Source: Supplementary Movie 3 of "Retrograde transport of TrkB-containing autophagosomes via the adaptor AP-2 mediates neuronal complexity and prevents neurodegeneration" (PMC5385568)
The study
The authors culture neurons from the cortex and hippocampus of postnatal mice and ask what the endocytic adaptor complex AP-2 does in living neurons, and whether it has any relation to autophagosomes.

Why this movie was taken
It is part of the basic description of AP-2 in control neurons, without knockout. The neuron expresses AP-2μ-mRFP (red, a tagged subunit of AP-2) and eGFP-LC3b (green, a marker of autophagosomes). The caption says axons are shown. Three panels show the same field: red channel left, merge in the middle (overlap looks yellow), green channel right. The colour assignment follows from the fluorescent tags. The methods describe live imaging at 12–16 days in culture, at 37 °C, with a 40× oil objective and CCD camera. Scale bar 5 µm. No clock is printed; the methods give one image per second for 30 s for related recordings, but the timing here is unsure. The direction of the cell body is not marked.

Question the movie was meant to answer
Where are the AP-2 and LC3b signals along the axon, how does each behave over time, and what relation, if any, do they have to each other?

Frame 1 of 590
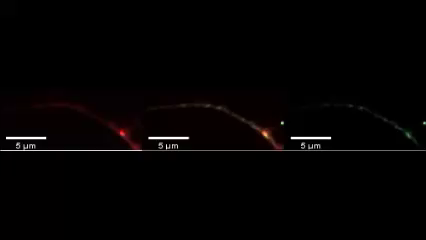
This axon belongs to a cultured mouse neuron that makes two tagged proteins. AP-2 is known as the adaptor that gathers cargo and clathrin at the plasma membrane during endocytosis, including vesicle recycling at synapses, and its μ subunit carries mRFP here. LC3b is soluble until it is coupled to lipid on a growing autophagosome membrane, so eGFP-LC3b gives both a diffuse cytosolic signal and bright puncta where it concentrates. In other work, axonal autophagosomes form mostly in distal regions and are carried by dynein along microtubules toward the soma, maturing as they go. The movie asks whether AP-2 stays at fixed endocytic sites or associates with these organelles, and whether the two move together.

At the start, AP-2 fills the thin axon weakly and concentrates in one strong punctum. LC3b is dim and slightly uneven along the shaft, with a modest local enrichment at almost the same place, so the two signals overlap there. This could be an autophagosome carrying AP-2, but an endocytic patch beside one, or a small swelling holding more of both proteins, would look similar at this resolution. One frame cannot show movement; shared displacement would argue for a physical link.

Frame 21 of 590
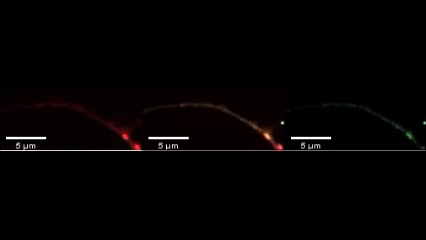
A second AP-2 cluster comes into view where the axon leaves the field, about 2 µm from the first. It brightens first at the edge and then shows as a distinct punctum slightly farther in, so it was probably carried in along the axon, although a cluster at the border coming into focus or assembling there could look similar. It has little matching LC3b, so at this point AP-2 concentrates both with and without a clear LC3b enrichment.

The original AP-2 punctum stays put, then shifts by about 0.5 µm toward the newcomer at frame 21. The LC3b enrichment moves by less than 0.2 µm, so AP-2, which began about 0.3 µm to one side of it, now lies almost on it, but joint transport is not shown. A displacement this small could be a brief motor-driven step, tethered jitter, or sequential imaging of the channels. The opposite shifts of the two AP-2 puncta argue against simple drift of the whole axon. Sustained runs are needed to decide.

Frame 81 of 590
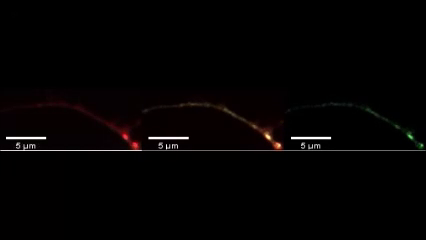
Both AP-2 clusters now coincide with concentrated LC3b, which strengthens the case that AP-2 associates with autophagosomes in this axon. The cluster near the border, which had little LC3b, gains a distinct LC3b punctum by frame 31 and keeps it, while its AP-2 barely moves. This abrupt gain looks more like an LC3b-positive organelle arriving from outside the field, or coming into focus, than an autophagosome forming, which takes minutes in other work; the uncertain timing leaves this open.

At the first cluster, LC3b changes from a broad patch to a brighter, variable signal that at times resolves into two or three spots in line along the axon. Probably several small organelles, or one elongated one, jostle there. Both AP-2 clusters stay within a few tenths of a micrometre and the border one edges slightly inward, so they seem paused or tethered. Shared long-range transport remains undemonstrated. A bright LC3b spot at the edge of the field, near a faint side process, dims from frame 31 and is gone by frame 41 without visible travel; it never has an AP-2 partner, and whether it left the field or the focal plane is unclear.

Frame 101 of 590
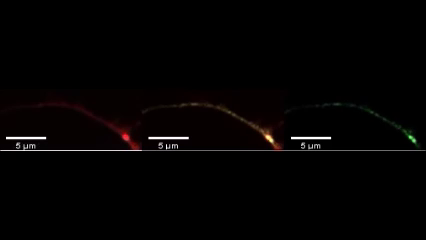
The AP-2/LC3b-positive cluster near the border ends its pause, moves inward along the axon and reaches the first cluster, which holds its place. The gap between their LC3b spots shrinks from about 1.8 to 1.4 µm, then to about 0.5 µm. AP-2 and LC3b both shift by about 0.4 µm in the first step, the best sign so far that AP-2 travels with an autophagosome, and the earlier stillness was a pause rather than a lasting tether. A microtubule motor probably drives the move, though its direction relative to the soma is unknown.

By the end, LC3b still resolves as two abutting spots, so the organelles have met, but fusion is not shown. AP-2 instead peaks once, at the first cluster, where its total signal is now more than a quarter higher, while AP-2 at the border falls back to about its level before the newcomer appeared. The arriving AP-2 has therefore most likely blurred into that peak, with little left behind. Loss of the border cluster from the field or focus would not explain the gain at the first cluster.

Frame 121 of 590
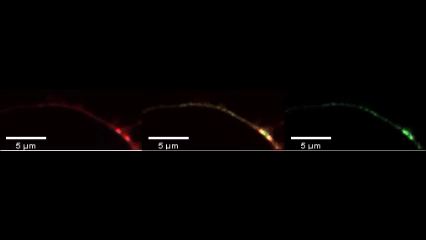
The two AP-2/LC3b-positive structures meet and then separate again, so the contact did not lead to lasting fusion. LC3b first condenses from two abutting spots into one compact body while AP-2 stretches along the axon. Both signals then resolve into a leading and a trailing part. The trailing part stays near the original site, while the leading AP-2 punctum lies roughly 1.2 µm farther into the visible axon, and LC3b advances the same way by slightly less, about 0.9 µm. This second shared displacement strengthens the case that AP-2 travels with LC3b-positive organelles, probably on a microtubule motor.

The return of two AP-2 puncta confirms that they had blurred together. The leading punctum appears where the newcomer would be if it had kept going at its approach pace, about 0.8 µm per distinct image, while the other stays near the old site. The newcomer therefore most likely passed the first cluster without stopping. An exchange, in which it stopped and the first structure left, would look alike at this resolution. The leading AP-2 sits 0.3–0.4 µm ahead of its LC3b peak, so AP-2 may occupy one end of the organelle, although sequential channel capture during movement could give the same offset.

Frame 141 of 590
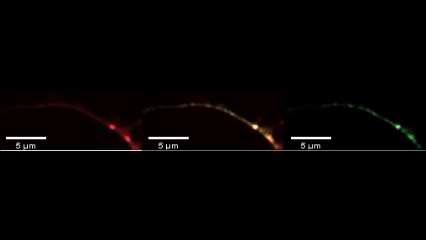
One AP-2/LC3b-positive organelle now pulls away along the axon while its neighbour stays behind, the clearest evidence so far that AP-2 and LC3b travel together. The leading AP-2 punctum and its LC3b punctum both move about 1 µm farther into the visible axon, following its course. The trailing AP-2 punctum stays within about 0.1 µm, so the gap widens from roughly 1.4 to 2.4 µm. Whole-axon drift cannot explain this; a microtubule motor probably can, but without knowing where the soma lies I cannot call it retrograde.

LC3b becomes a compact, bright spot on the mover. The trailing site keeps strong AP-2 with dimmer, spread-out LC3b, but AP-2 and LC3b there simply return to about the amounts present before the two structures met. The mover has therefore left without visibly stripping its neighbour, although the AP-2-to-LC3b ratio differs between the two. AP-2's lead over LC3b shrinks from 0.3–0.4 µm to 0.1–0.2 µm as its advance slows, which weakens the idea that AP-2 marks one fixed end and favours a channel-timing offset.

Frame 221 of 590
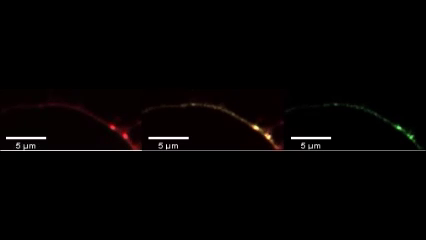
The run has ended: the leading AP-2/LC3b organelle now pauses, so its transport is stop-and-go. Its AP-2 and LC3b puncta stay concentrated and overlapping while wobbling by only about 0.2–0.4 µm, with no net advance. It may be tethered, or its motors briefly inactive or opposed.

The trailing AP-2 punctum shifts about 0.3 µm toward it at frame 171 and stays there, narrowing the gap from roughly 2.4 to 1.9 µm. LC3b at this site changes far more than AP-2: it breaks into several spots in line, brightens strongly around frame 181, dims, then gathers into a compact punctum coinciding with AP-2 by frame 201, with a smaller spot beside it at the end. Probably several LC3b-positive structures shuffle past a steadier AP-2-rich one, although focus changes could contribute. Both AP-2 puncta now have clear LC3b partners again, but only the leading one has made a sustained shared run.

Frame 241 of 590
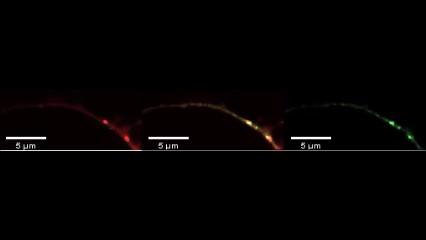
The paused leading AP-2/LC3b organelle resumes its run, while the trailing AP-2 punctum shifts about 0.3 µm the other way. The leading AP-2 advances about 1.1 µm farther into the visible axon, in the same direction as its earlier run, and the gap widens from about 1.9 to 3.3 µm. A second shared run after a pause strengthens the case that AP-2 rides with this organelle, probably on a microtubule motor.

AP-2 steps first, by about 0.4 µm, while LC3b barely moves; LC3b then follows by about 0.9 µm, leaving AP-2 slightly ahead. The trailing AP-2 also lies ahead of its LC3b, in the opposite direction, which argues against a fixed misalignment between channels. Sequential capture could explain both offsets, as could AP-2 at each organelle's advancing end.

A small LC3b spot with little AP-2 remains near where the leader had paused. It is probably a separate structure previously blurred with it, though shedding of a fragment is possible.

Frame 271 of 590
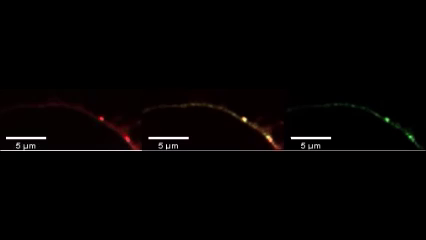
The leading AP-2/LC3b organelle finishes its second run and pauses again, which supports stop-and-go transport of both proteins on one structure. By frame 251, AP-2 has advanced about 0.5 µm and LC3b about 0.7 µm. Both then stay within roughly 0.1 µm, while the trailing AP-2 punctum hardly moves, so the gap widens from about 3.4 to 4.1 µm.

As the leader stops, AP-2's lead over LC3b shrinks from about 0.3 µm to 0.1–0.2 µm or less. This favours a channel-timing offset over AP-2 marking the advancing end. At the trailing site, AP-2 remains about 0.4 µm from the main LC3b peak despite little motion, so timing cannot easily explain that offset. A dimmer LC3b lobe lies on the same side as AP-2, probably reflecting adjacent structures.

The small LC3b spot behind the leader gives way to faint patches. It may have dispersed, moved or left focus; degradation is not shown.

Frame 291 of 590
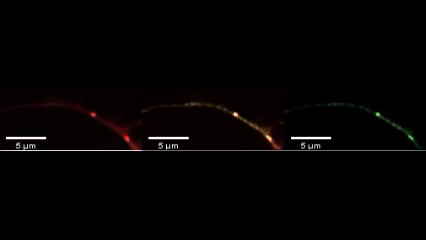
The leading AP-2/LC3b organelle makes a third run in the same direction after its pause, while the trailing AP-2 punctum stays within about 0.1 µm and the gap widens from about 4.1 to 5.1 µm. Three stop-and-go runs that never reverse suggest one dominant motor type, probably dynein if this is a mature autophagosome, but the soma's direction remains unknown.

AP-2 advances about 0.7 µm while LC3b moves only 0.2 µm, so midway the two lie nearly 0.7 µm apart. LC3b then covers about 1.1 µm and AP-2 0.4 µm, and they coincide again, with LC3b perhaps slightly ahead. This further weakens AP-2 marking a fixed leading end and fits sequential capture of a moving organelle; two elastically linked structures that briefly separate could look alike.

At the trailing site, LC3b spreads along the axon, then dims and recentres within about 0.2 µm of AP-2. Faint LC3b beads between the sites are too inconstant to track.

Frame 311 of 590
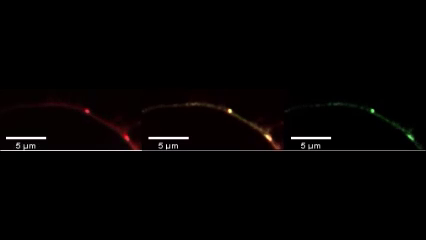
The leading AP-2/LC3b organelle carries its third run onward without a resolvable pause, again in the same direction, and slows toward the end. Its AP-2 advances about 0.6 µm and then 0.2 µm, its LC3b about 0.3 and then 0.5 µm, so by frame 311 each has moved about 0.8 µm. The trailing AP-2 punctum stays within roughly 0.1 µm, so the gap widens from about 5.1 to 5.9 µm. Equal net displacement over repeated runs makes chance overlap with a stationary AP-2 site very unlikely and supports AP-2 being physically linked to this LC3b-positive organelle, which probably rides a microtubule motor.

AP-2 again leads midway, by about 0.3 µm, before LC3b catches up to within 0.1 µm. An offset that appears during motion and closes as AP-2 slows fits sequential capture best, though a stretchable link remains possible.

At the trailing site, LC3b contracts to a dimmer spot, then brightens and lengthens over a steady AP-2 punctum. This probably reflects shuffling or focus changes at a tethered structure, not new autophagosome formation.

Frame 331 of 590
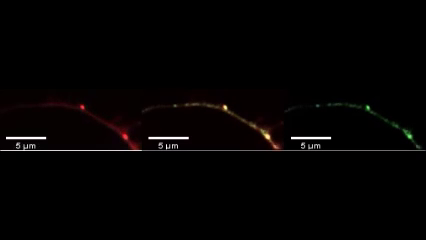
The leading AP-2/LC3b organelle keeps moving in the same direction at a lower, fairly even pace of 0.3–0.4 µm per distinct image. AP-2 nets about 0.8 µm and LC3b about 0.7 µm, further supporting AP-2 being carried on this LC3b-positive structure, probably by one dominant motor type. AP-2 stays only 0.1–0.2 µm ahead at both new positions. An offset this far below optical resolution fits channel timing during slow movement, but cannot exclude AP-2 toward one side of the organelle.

The trailing AP-2 punctum also shifts, by about 0.2 µm toward the leader, then holds, and the gap widens to about 6.4 µm. Its LC3b splits into a doublet, then one part coincides with AP-2 while a dimmer lobe extends toward the leader, again suggesting adjacent structures. A small LC3b spot without AP-2 appears far ahead of the leader, too briefly to identify.

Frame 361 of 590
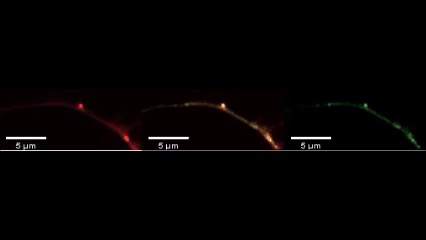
The leading AP-2/LC3b organelle slows sharply: it nearly stalls until frame 351, then takes a small step in its usual direction. AP-2 nets about 0.3 µm and LC3b about 0.4 µm, and the two puncta end in register. This fits AP-2 riding on the organelle, with its earlier lead reflecting channel timing rather than a fixed leading end. Its motors are probably less engaged, or an obstacle or tether holds it. The near-stall spans three distinct images, with AP-2 moving only about 0.1 µm, so it is a real slowing.

The trailing AP-2 punctum shifts about 0.3 µm the opposite way by frame 351, then partly returns, and the gap reaches about 6.9 µm. Its LC3b breaks from a bright compact body into dim beads by frame 361, while AP-2 stays strong. LC3b also dims on the leader, so focus or acquisition may contribute; the breakup probably reflects shuffling structures, and degradation is not shown.

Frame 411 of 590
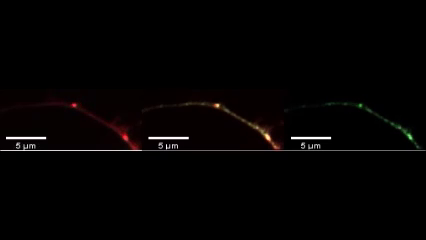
The leading AP-2/LC3b organelle resumes its slow, stepwise advance in the usual direction. AP-2 nets about 0.8 µm and LC3b about 0.6 µm, and the gap to the trailing site widens from about 6.9 to 7.5 µm. AP-2 moves first, by about 0.6 µm in two steps. LC3b follows and coincides with it by frames 394–403 as AP-2 nearly stops; AP-2 then steps ahead again by about 0.2 µm. At each sampled point LC3b lies close to AP-2's previous position, so it follows the same path with a delay. This fits LC3b being imaged slightly earlier than AP-2 on one motor-driven organelle, although a stretchable link between two structures could look alike.

At the trailing site, LC3b regathers from dim beads into a bright body over AP-2, which shifts only about 0.2 µm toward the leader. The earlier breakup was therefore reversible, favouring shuffling structures or focus changes over degradation. LC3b spots farther along the axon, beyond the leader, fade without AP-2 partners.

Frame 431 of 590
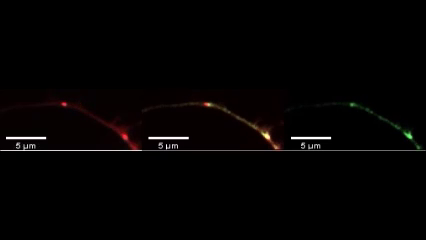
The leading AP-2/LC3b organelle speeds up again, making a faster run of two successive advances in its usual direction. AP-2 moves about 0.6 µm and then 0.7 µm, and LC3b about 0.4 µm and then 0.6 µm, while the trailing AP-2 punctum stays within about 0.1 µm. The gap therefore widens from about 7.5 to 8.6 µm. The motors that slowed earlier are probably pulling effectively again, or an obstacle has cleared.

AP-2's lead over LC3b grows from about 0.2 to 0.4 µm as the organelle accelerates, then holds while the speed is similar. An offset that follows speed is what LC3b being imaged slightly before AP-2 would give. A stretchable link, with AP-2 on the pulled side, could behave alike, and only another pause would test whether the two realign.

At the trailing site, LC3b brightens and broadens over steady AP-2, with a lobe toward the nearby side process. This probably reflects neighbouring LC3b-positive structures gathering there or coming into focus.

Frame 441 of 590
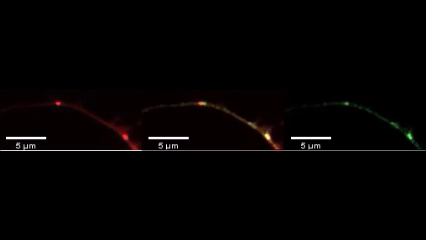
The leading AP-2/LC3b organelle keeps running in its usual direction, so its motors are still engaged rather than tiring after the last burst. AP-2 and LC3b each advance about 0.7 µm while the trailing AP-2 punctum stays within about 0.1 µm, and the gap widens from about 8.6 to 9.3 µm. This sustained shared transport again supports AP-2 being physically linked to the LC3b-positive structure.

AP-2 stays ahead of LC3b by about 0.4–0.5 µm, much as before. A steady offset at steady speed fits LC3b being imaged slightly earlier, but AP-2 on a separate structure pulled just ahead would look the same until the next pause.

At the trailing site, LC3b dims and narrows over unchanged AP-2, while an LC3b patch with little concentrated AP-2 brightens about 2.4 µm along the axon toward the leader. LC3b-positive material may have moved out of the cluster, but no path between the two is visible, so separate structures or focus changes remain possible.

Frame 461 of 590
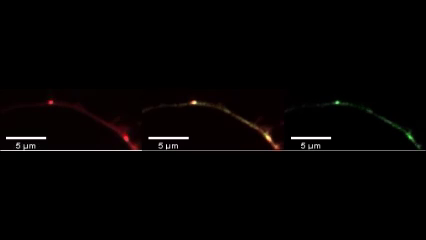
The leading AP-2/LC3b organelle slows but keeps moving in its usual direction, and its two signals close up, as expected if both ride one structure. AP-2 advances about 0.4 µm twice, down from 0.7 µm, while LC3b covers about 0.7 and then 0.4 µm. AP-2's lead shrinks from about 0.45 to 0.15 µm. This supports LC3b being imaged slightly earlier and argues against AP-2 sitting on a separate structure at a fixed distance ahead; an elastic link relaxing as the pull weakens remains possible. The organelle never clearly stops, because the hold from frame 451 to 454 is probably a repeated image.

The trailing AP-2 shifts about 0.2 µm the opposite way and the gap reaches about 10.3 µm. The LC3b patch between the sites has vanished by frame 451 without visible travel, which weakens the idea that material was leaving the cluster and favours a transient structure or focus change. LC3b over the trailing AP-2 first elongates, then dims, while AP-2 persists.

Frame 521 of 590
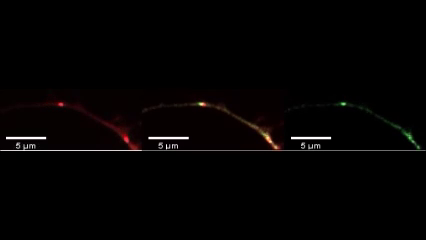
The leading AP-2/LC3b organelle stops advancing by frame 481, jitters back and forth, then makes its first clear reversal toward the trailing site, whose AP-2 stays within about 0.1 µm. AP-2 and LC3b net about 1.3 and 0.8 µm backward, and the gap narrows from about 10.3 to 9.2 µm. One motor type may still dominate, since the advance was far longer than this return, but it no longer acts unopposed. Axonal autophagosomes in other work carry both dynein and a normally inhibited kinesin, and reverse more often when kinesin is released [PMC10304398]; a similar loss of balance is a guess here, because no motor is labelled.

The two signals nearly coincide at frames 481–491, so AP-2 has not left. Their order then swaps: by frame 511 AP-2 lies about 0.6 µm nearer the trailing site, and LC3b catches up to within 0.3–0.4 µm. This argues against AP-2 marking a fixed end and fits LC3b being imaged slightly earlier on one jittering organelle. Two loosely linked structures passing each other could look similar.

At the trailing site, LC3b again breaks from a compact body into dimmer spots, some toward the side process, over steady AP-2; reshuffling or focus changes probably explain this.

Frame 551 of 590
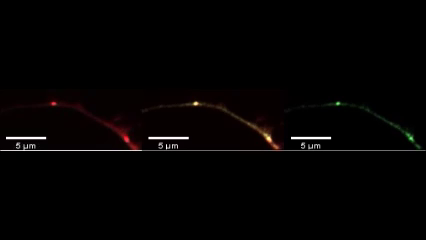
The leading AP-2/LC3b organelle ends its backward movement and turns again in its usual direction, so the reversal was a brief excursion. Opposing motors are probably still competing, with the side that drove the earlier runs regaining control. AP-2 is already stationary at frame 531, where LC3b catches up to within about 0.1 µm. Both then move off, AP-2 by about 0.3 and 0.5 µm and LC3b by about 0.2 and 0.7 µm. The trailing AP-2 punctum stays put, and the gap widens from about 9.2 to 10.0 µm.

AP-2 slightly precedes LC3b at the turn, now on the opposite side from before, and the two coincide again by frame 551. Realignment at the turn, then a swapped lead, again fits one organelle with LC3b imaged slightly earlier; an elastic link between two structures remains possible.

At the trailing site, LC3b spots regather into a compact punctum over unchanged AP-2, again probably reshuffling or refocusing rather than degradation.

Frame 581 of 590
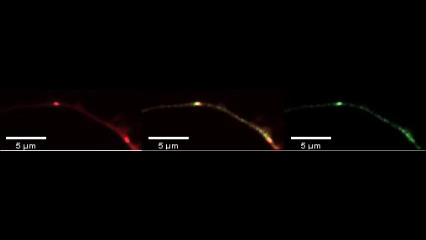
The leading AP-2/LC3b organelle fails to resume a sustained run: AP-2 edges about 0.2 µm in the usual direction, then turns back by about 0.5 µm in two steps. The gap to the steady trailing AP-2 goes from about 10.0 to 10.2 and then 9.8 µm. My earlier suggestion that the original motors were regaining control was therefore premature; opposing motors probably remain balanced, or a tether restrains the organelle.

LC3b follows more weakly, by about 0.1 µm out and 0.3 µm back. The two nearly coincide at the turn, then AP-2 precedes by about 0.25 µm on the return. This again fits one organelle with LC3b imaged slightly earlier, though a flexible link between two remains possible.

At the trailing site, LC3b spreads from a compact punctum into an elongated patch toward the leader, over steady AP-2, probably by reshuffling or refocusing. An LC3b spot without AP-2 appears about 4 µm away only at frame 561, so not all LC3b enrichments carry concentrated AP-2.

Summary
In this axon, AP-2, best known as an endocytic adaptor, concentrates on a moving LC3b-positive organelle, probably an autophagosome, and at a persistent site near a side process. At frame 1, one AP-2 punctum overlaps modest LC3b enrichment. A second enters near the field edge by frame 21, gains clear LC3b by frame 31, pauses, and runs inward from about frame 81. It meets the first around frames 101–111 and most likely passes it: one continuous track of steady pace crosses a stationary one, and the AP-2 added to the site during the meeting leaves again. From frames 121 to 461, the traveller moves along the axon in runs and pauses, widening the AP-2 gap from about 1.4 to 10.3 µm. It then stalls and reverses, narrowing the gap to 9.2 µm by frame 521, before recovering to 10.0 µm by 551 and turning back to 9.8 µm by 581. Opposing microtubule motors probably drive this. The other AP-2 cluster shifts only slightly, while its LC3b repeatedly spreads and regathers. The movie holds 59 distinct images, each shown for ten frames; their interval is unconfirmed, so I give frames rather than speeds.

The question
The movie answers partly. AP-2 and LC3b both occur faintly along the shaft and concentrate together on one mobile structure and one nearly stationary site. Frames 141, 311 and 581 show the mobile overlap; repeated shared runs and the reversal (frames 461–521) make chance overlap very unlikely and strongly support physical association. LC3b is more variable, and some LC3b spots lack concentrated AP-2 (frames 331, 561). AP-2 precedes LC3b in either direction of travel. The offset grows with displacement, averages near zero when the organelle is nearly still, and is best matched by LC3b being imaged about half an image interval earlier. The companion movie of TrkB-mRFP with LC3 shows the mRFP signal ahead during movement too. Sequential imaging of one organelle is therefore the best reading, though an elastic link is not fully excluded. Other work reports AP-2 binding the dynactin subunit p150Glued on lysosomes [PMC11101406], but direct binding, AP-2's function, autophagosome identity and soma-directed transport are not shown here.

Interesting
First, the traveller loses its directional persistence after frame 461. Its dominant motor may lose an adaptor, or it may meet an obstacle or tether. The reversal is clear; the cause is a guess. Imaging microtubules and an acidity reporter with a marked soma, then acutely inhibiting dynein, would test this.

Second, the trailing AP-2 cluster persists while its LC3b breaks up and regathers (frames 331–411, 461–551). This could be an endocytic or presynaptic site where LC3b-positive organelles pause. Confidence is moderate that LC3b varies more, but low on the cause, because focus may contribute. Synaptic and clathrin markers with fast volumetric imaging would help.

Third, two AP-2/LC3b structures meet and part without lasting fusion (frames 101–141). Passage is the simplest reading, and AP-2 at the stationary site returns to about its earlier amount; a one-for-one swap or a brief exchange of content cannot be excluded. Confidence in the separation is high, in passage moderate, and in exchange low. Photoactivating one organelle's LC3b and using simultaneous two-channel super-resolution imaging would distinguish these.

